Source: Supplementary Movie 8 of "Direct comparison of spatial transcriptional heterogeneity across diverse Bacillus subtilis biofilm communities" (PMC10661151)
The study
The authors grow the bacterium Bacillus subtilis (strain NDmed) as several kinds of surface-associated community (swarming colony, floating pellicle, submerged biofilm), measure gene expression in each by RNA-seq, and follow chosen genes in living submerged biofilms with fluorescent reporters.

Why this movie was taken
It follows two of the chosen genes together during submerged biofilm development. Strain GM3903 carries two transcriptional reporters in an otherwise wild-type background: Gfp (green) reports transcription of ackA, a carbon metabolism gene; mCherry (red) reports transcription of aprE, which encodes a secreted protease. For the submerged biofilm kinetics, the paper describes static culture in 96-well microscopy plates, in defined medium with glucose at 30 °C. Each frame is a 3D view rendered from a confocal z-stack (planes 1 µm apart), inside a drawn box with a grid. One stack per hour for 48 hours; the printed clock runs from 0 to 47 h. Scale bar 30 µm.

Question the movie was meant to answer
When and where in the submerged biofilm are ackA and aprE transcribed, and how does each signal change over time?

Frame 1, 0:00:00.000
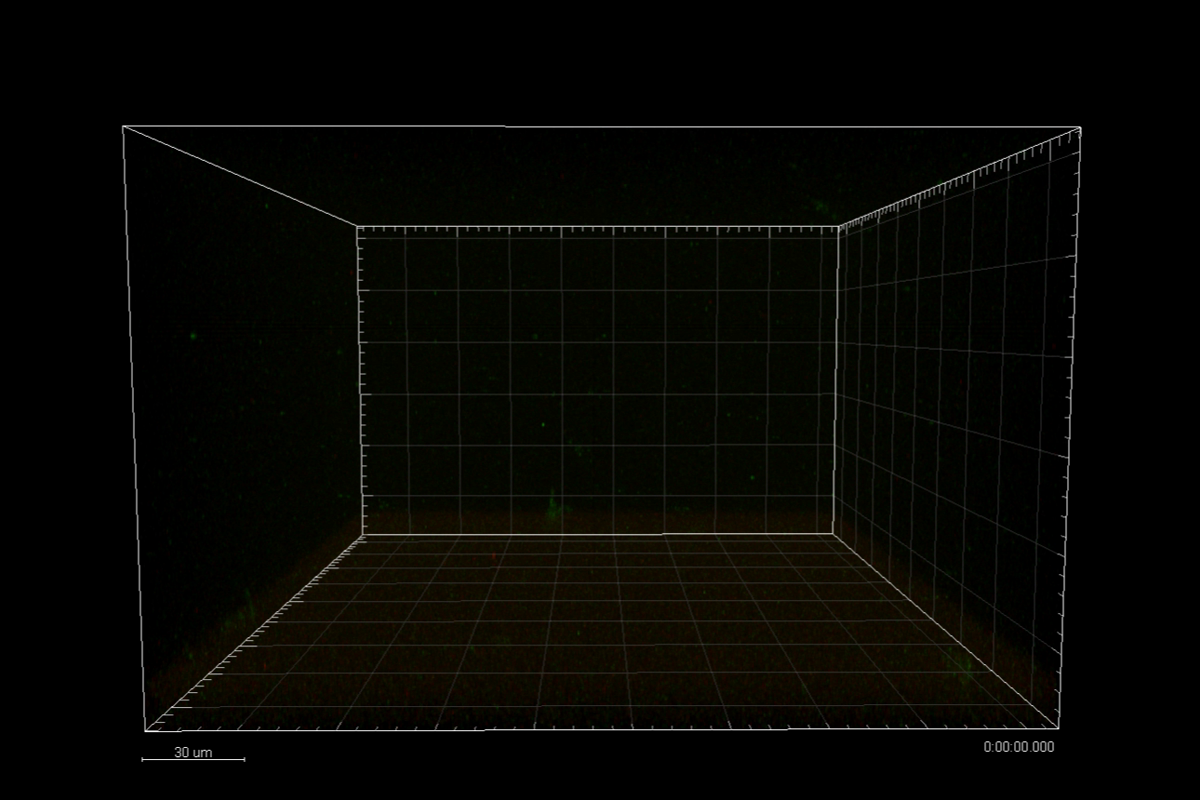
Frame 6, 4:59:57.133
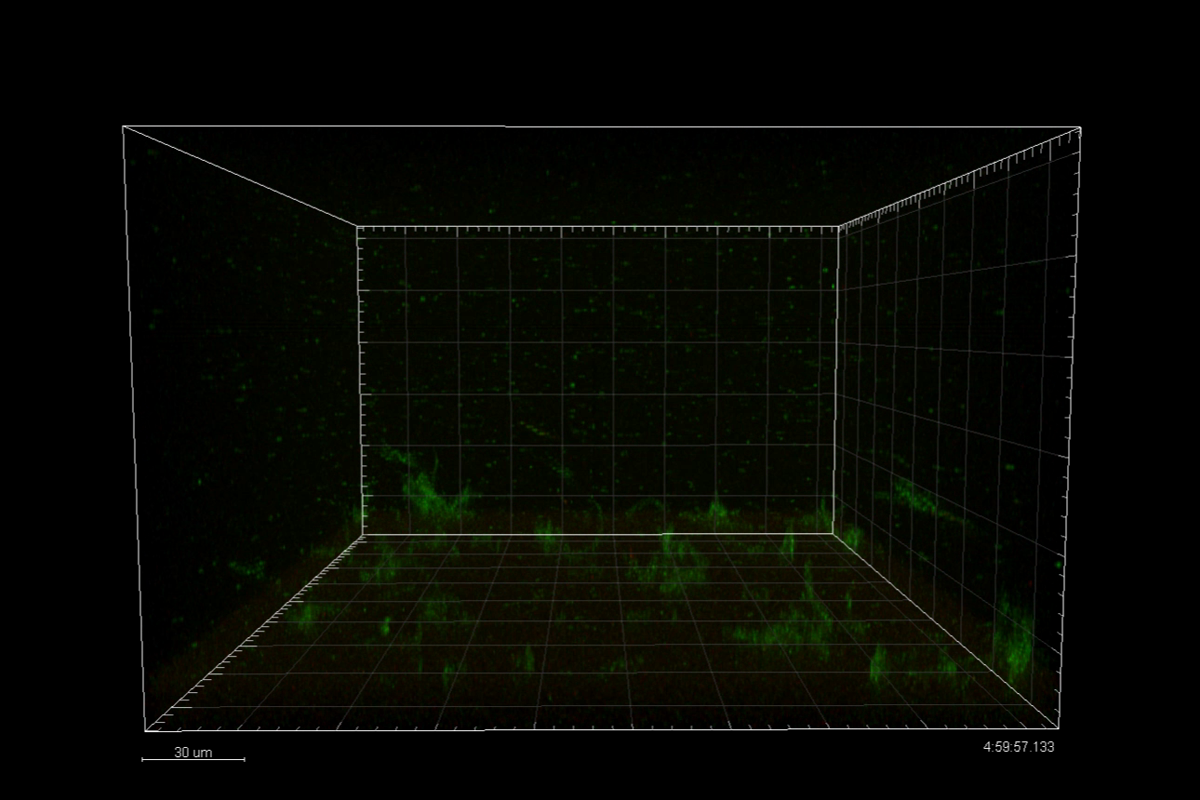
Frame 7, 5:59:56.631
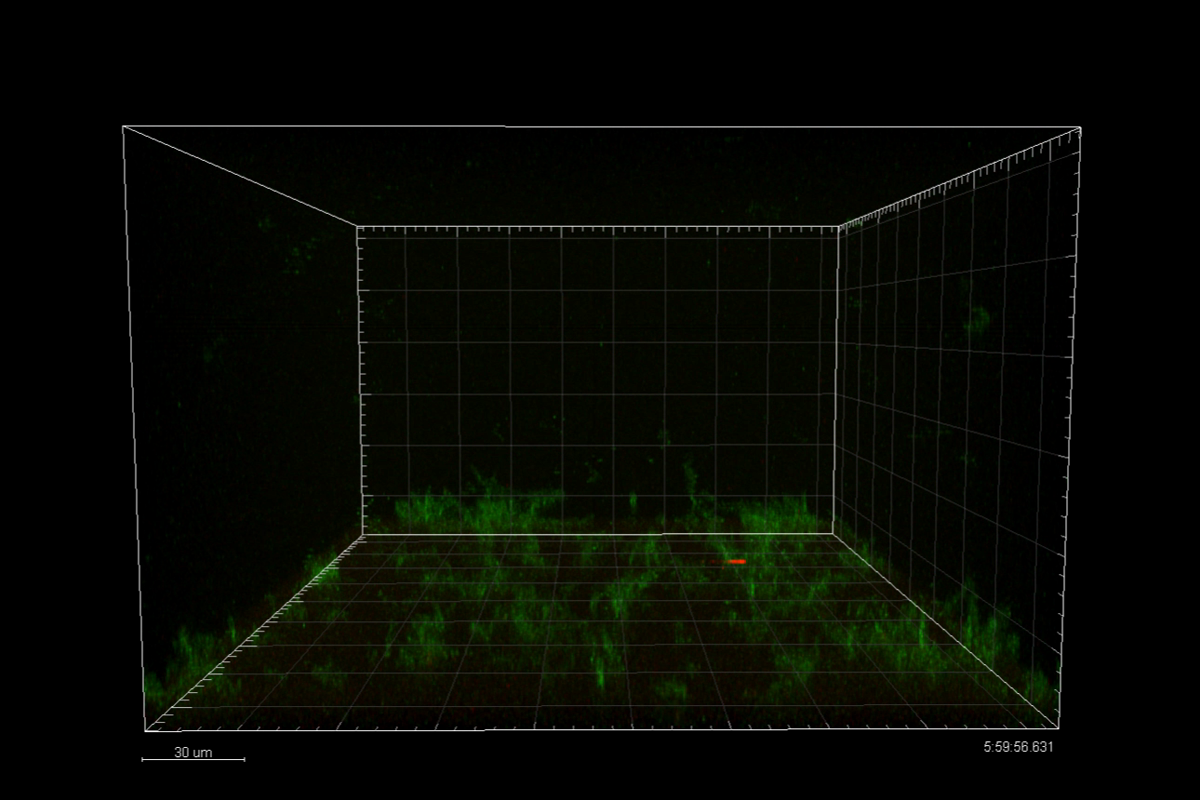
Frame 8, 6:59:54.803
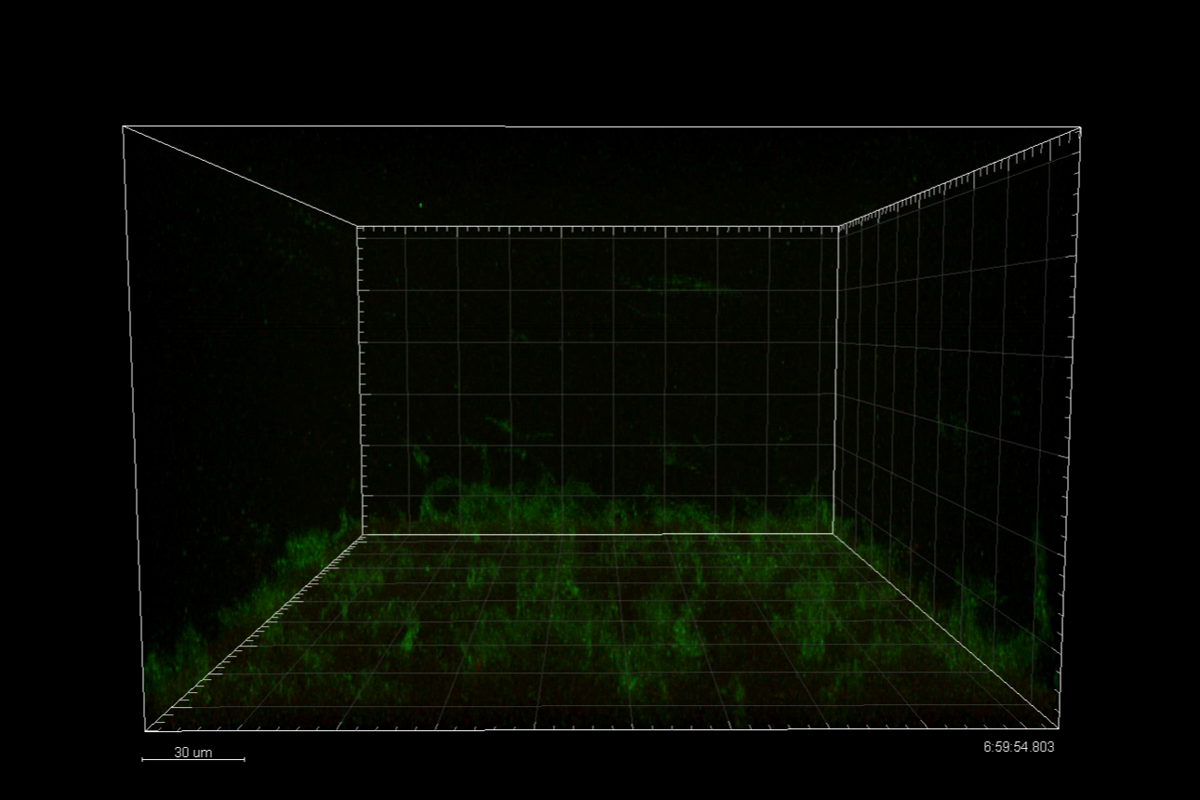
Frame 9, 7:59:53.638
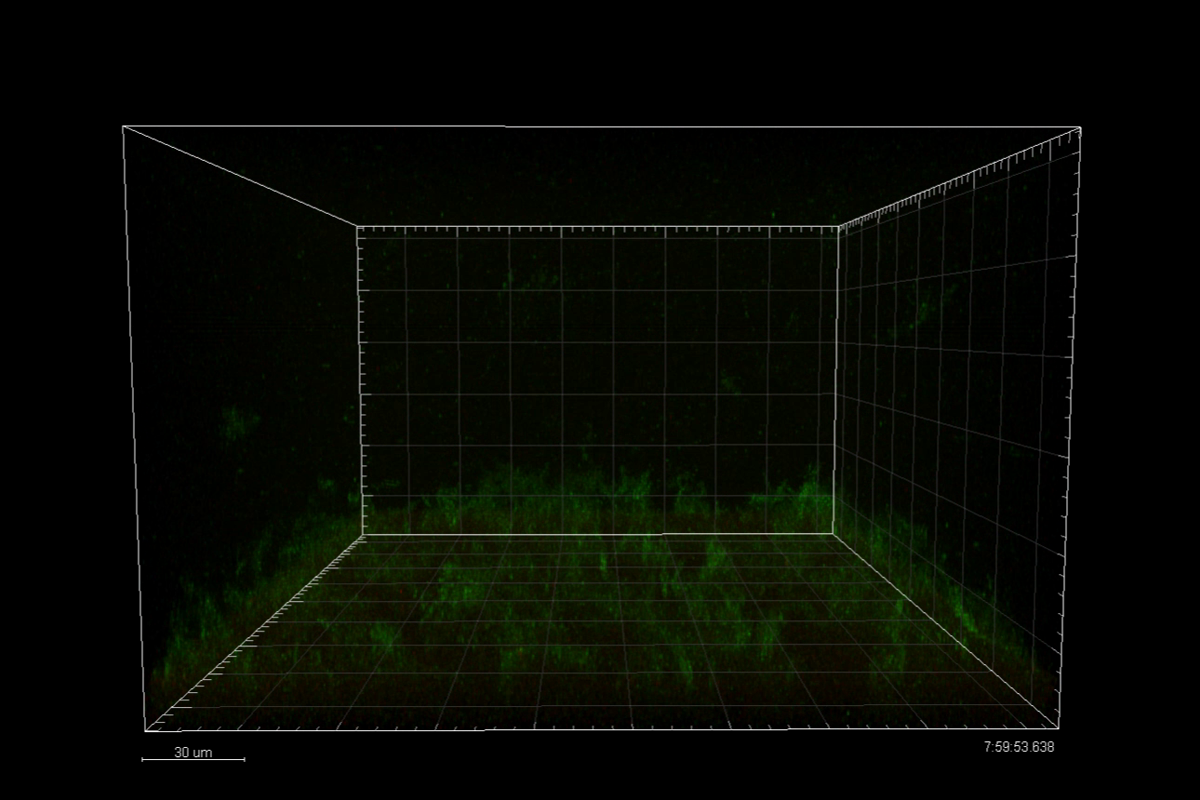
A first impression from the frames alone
One-way movement is already present at 0 to 2 h, before a layer exists, and largely ends after about 22 h. At 0, 1 and 2 h a faint mCherry speck near the back of the base appears to advance each hour in one direction, and a small Gfp patch moves the same way. Later bodies move in that direction too, including the doubly bright body from 16 h, whose largest step is between 20 and 21 h; it then slows and is almost still after about 25 h. Movement of isolated objects before a cohesive layer exists favours field drift or slow flow over sliding of the biofilm. The early Gfp patch does not advance in equal steps with the speck, so identities and depth are uncertain. If it is drift, the early time course samples different stretches of the biofilm and the 21 h Gfp high may be spatial. If it is not drift, a whole layer is translocating over hundreds of micrometres, which would be remarkable.

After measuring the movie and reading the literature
Apparent biofilm travel is microscope position drift
The sideways movement of bacteria in the first day of this movie is most likely the camera's view shifting along the plate, because a different strain filmed at matching times in another movie shifts sideways by nearly the same distance in the same hours.

Two tests could not be run: no fixed mark on the plastic was visible, and neither stage logs nor raw stacks were available. Evidence for the first two hours is thin. The conclusion therefore rests on a twin movie and on controls.

The movement itself is real in the pixels. With the floor rectified to micrometres, a faint aprE-reporter speck advances 13 and then 14 µm in the first two hours; another advances 22 and 23 µm from 13 to 15 h; and the bright body seen from 16 h crosses nearly the whole field by 24 h, with one jump of about 75 µm between 20 and 21 h. Whole-field registration agrees. Steps that are reliable in both twin movies add to 214 µm; including weaker ones, about 400 µm. From 25 h the field only jitters. One step, 8-9 h, goes slightly backwards.

The twin is Movie 9, another strain with comGA and skfA reporters. Its clock shares the irregularities of Movie 8's, so I infer one run. In 15 of 24 early steps both movies give a reliable peak, and their sideways shifts agree: r = 0.96, median difference 4 µm, with the match lost at other lags. A check not selected on Movie 8's own peaks supports 15 of 20 steps, where 2 are expected by chance, and 7 of the 12 large ones. Five steps fail it, and the depth components often disagree, so only the sideways drift is shown as shared. Movie 6 stays within 3 µm per step; Movie 5 within 5.5 µm in 21 of 22 reliable steps, with one weak exception. Movie 4 could not be judged early.

Two separate communities are very unlikely to slide by such similar irregular steps, so the imaged position probably moved relative to the plate. Whether stage, holder or thermal settling was to blame is untested.

For the biology, early frames sample successive stretches of biofilm, so clusters should not be read as migrating. The brief Gfp high at 21 h is not mainly a change of place: layer that stays in view brightens, then dims at 22 h when the field moves only 6 µm, though new ground is somewhat brighter. The published height-time plots show ackA falling and aprE rising in three replicates. I found no mention of the drift in the passages and supplements searched. Offset and drift from moving between wells is already documented (PMC11355451). This is an instrument artefact of low interest; the first reader's suspicion of drift was right.

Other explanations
Biofilm sliding as a layer (about 1%): needs two strains in separate wells to slide by nearly equal irregular hourly steps, while Movies 5 and 6 stay still.
Liquid flow or evaporation in the wells (about 3%): could be shared across a run, but should carry loose cells farther than attached ones and would not readily give matching irregular steps; bodies within the layer keep their identity over hours. Not tested directly, for lack of a fixed mark.
Mistaken identity or chance (about 1% for the run; perhaps 20% for the 0-2 h specks alone): permutation, lag and random-window tests reject it for the run.
Camera move in the rendering: excluded, box and grid are static.
'The 21 h Gfp high is spatial': not favoured. The layer seen at both 20 and 21 h rises x1.07 (full field x1.13) although it moved toward the slightly dimmer right side, and from 21 to 22 h the same layer falls x0.88 with a shift of only 6 µm. Movie 9's green mean also rises at 21 h, 9.54 to 10.84. Against this: new ground is brighter (33.1 vs 31.2), and the 20-21 h registration is weak, so a part may be spatial.

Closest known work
PMC11355451 (opened, passages) is nearest: moving the stage from well to well in multi-sample time-lapse gives field offset, jitter and drift. Same: well plates, whole-field lateral shift. Differs: mammalian cells on an Incucyte, aimed at correction. Left as new: only that this particular biofilm movie and its twin show it.
PMC9486643 (opened, one passage): growing B. subtilis colony biofilms expand radially by division at the edge; real movement, but not a uniform shift shared between wells.
PMC5374384 (listing only): colony biofilm expansion; different setting, not opened.

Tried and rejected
Plain registration locked to the drawn grid; fixed by masking and template subtraction. Two heavy scripts returned nothing. Movie 4 (GM3900, every 90 min) gave scattered, inconsistent early shifts and grid-locked ones: no verdict; from its frame 26 on, its sideways steps are small with jumps of about 8 µm in depth. Spatial origin of the 21 h Gfp high: not supported. Shared late jitter: weak, not claimed. Shared depth shifts: inconsistent, not claimed.

